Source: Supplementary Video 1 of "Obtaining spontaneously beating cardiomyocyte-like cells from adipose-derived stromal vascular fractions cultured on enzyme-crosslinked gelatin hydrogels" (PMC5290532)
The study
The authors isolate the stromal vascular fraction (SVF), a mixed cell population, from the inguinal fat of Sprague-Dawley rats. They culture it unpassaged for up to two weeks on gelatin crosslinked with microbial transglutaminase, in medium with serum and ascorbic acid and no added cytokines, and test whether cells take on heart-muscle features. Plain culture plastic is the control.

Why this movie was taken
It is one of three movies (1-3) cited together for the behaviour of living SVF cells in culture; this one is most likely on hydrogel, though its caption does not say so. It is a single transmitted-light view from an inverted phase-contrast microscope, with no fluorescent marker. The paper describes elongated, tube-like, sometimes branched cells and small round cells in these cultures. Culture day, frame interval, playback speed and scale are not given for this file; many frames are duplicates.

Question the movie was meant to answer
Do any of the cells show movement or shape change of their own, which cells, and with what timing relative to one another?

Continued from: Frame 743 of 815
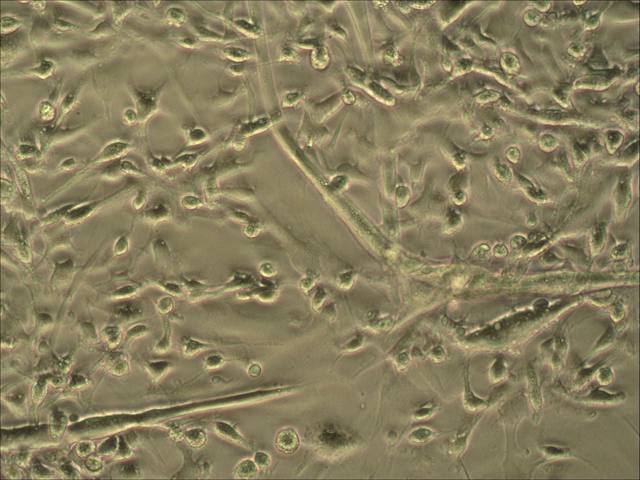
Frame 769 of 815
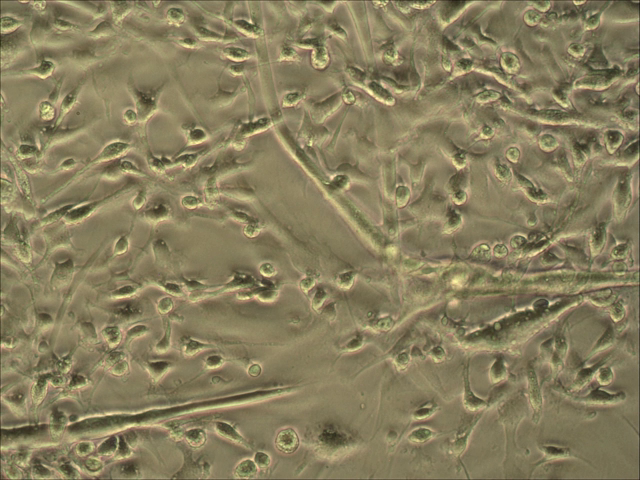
The branched tube turns firm again and then falls back. At frame 745 the broad arm's upper border is dark and smoothly curved, the angled arm is granular and the junction spot compact; at 769 both arms are pale-edged and soft. The bright spots move out of the bend at 745, then back into the angle between the arms at 769, deeper than where they began. This repeats the earlier geometry, with a stronger inward pull or recoil at the end. Graded actin–myosin tension would explain it, and two shortening arms would again make soft the contracted form, but neither calcium nor shortening is seen.

The tapered tube stays extended while the branched tube firms at 745, and is partly drawn toward its thick end by 769, when the cell lying across it is a less clear oval. It is an intermediate position, either a weaker pull or one caught partway, and it shares only the second of the branched tube's two steps. The wedge-shaped cell does not follow, though its pale bodies persist; free-lying small cells stay in place.

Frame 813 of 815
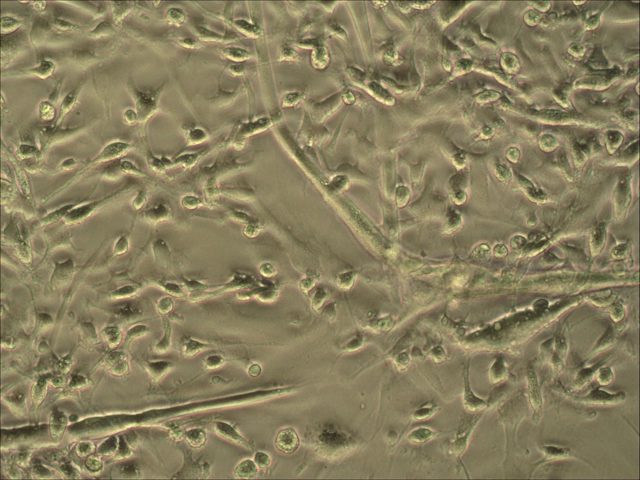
Both tubes are still active as the recording closes. The branched tube stays soft at frames 793 and 797, where its junction sits deeper in the angle between the arms than in any earlier view, and at 813 it firms partly: the angled arm's lower end is granular, the junction spot breaks up, and the bright spots move out of the bend. The tapered tube is drawn strongly toward its thick end at 793, extended at 797 only four frames later, and nearly extended at 813. Its quick return happens while the branched tube scarcely changes.

Overall, two large tubes move repeatedly, each carrying the small cells attached to it, and their states show no fixed relation; free-lying small cells and the wedge-shaped cell show no matching motion. That fits separately triggered, muscle-like contraction. Thick, multinucleate tube-shaped cells from mouse fat also beat spontaneously, some in synchrony, and were judged more cardiac than skeletal in their calcium dependence [PMC4206990]. Shape alone cannot make that distinction here, nor prove which form is contracted, and the sparse views hide the true rhythm.

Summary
This mixed fat-derived culture contains two large tube-like cells, or joined cells, that repeatedly change shape by themselves among small cells that otherwise stay in place. The recording holds only about fifty separate views, each repeated for 4 to 28 frames, so it samples the motion sparsely. The branched tube is crisp and folded at 1, 145, 265, 361, 385, 461, 519 and 581, firm at 59, 649, 677 and 745, briefly part-firm at 125 and 419, and softer in most other views. Its arms and junction change together, and the junction moves into the bend in the soft form by up to about a fifth of a small round cell's diameter. The tapered tube is active from the start, not only late: its thick part is drawn away from the free tip in views starting at 35, 93, 145, 241, 285, 381, 447, 505, 581, 663 and 793, among others, and returns between. Small cells attached to either tube ride with it. Actin–myosin tension, probably set by calcium, would explain this. Two shortening arms anchored at their ends would make soft the contracted form, but this is unproven.

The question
The movie answers most of it. Yes, cells change shape on their own: the branched tube and the tapered tube, both many times. The branched tube's arms change in the same views, so they are one cell or tightly coupled. The two tubes do not keep step: crisp and soft forms of one occur with drawn-back and extended forms of the other in no fixed combination (for example both 145 and 165 with the tapered tube drawn back, and both 385 and 399 with it extended). Free-lying small cells show no matching motion, and the wedge-shaped cell changes only slowly. Rate, regularity, speed of switching and length of holds are not answered, because sparse views at unknown intervals could make even a steady beat look irregular. Cardiac identity and which form is contracted are not answered either.

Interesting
1. The branched tube is caught in intermediate forms (125, 251, 285, 419, 447, 505, 649–677). They may be moments within an ordinary smooth contraction, caught by chance, or truly graded contractions. I am sure of the forms, not of the cause. Recording at a frame rate well above the beat, with calcium imaging, would separate these, and blebbistatin would show which form is contracted.

2. The wedge-shaped cell gains a pale, rounded body. It begins to lighten near 475–525, is distinct by 591 and more than doubles in area by about 780; a second appears near the lower edge from about 685. The dark body on its upper edge was there from the start. These could be vacuoles, engulfed material, lipid droplets or surface blebs, and may signal stress. I am fairly sure of the change. Dextran uptake, lipid dye and a viability dye would separate these.

3. The junction creeps farther into the bend through the movie, in both soft and crisp views, by about a tenth of a round cell's diameter, while the background stays fixed. This could mean rising baseline tension, or yielding of the gel or attachments. Confidence in the creep is good, in its cause low. Beads in the gel, tracked through contraction and after blebbistatin, would distinguish them.

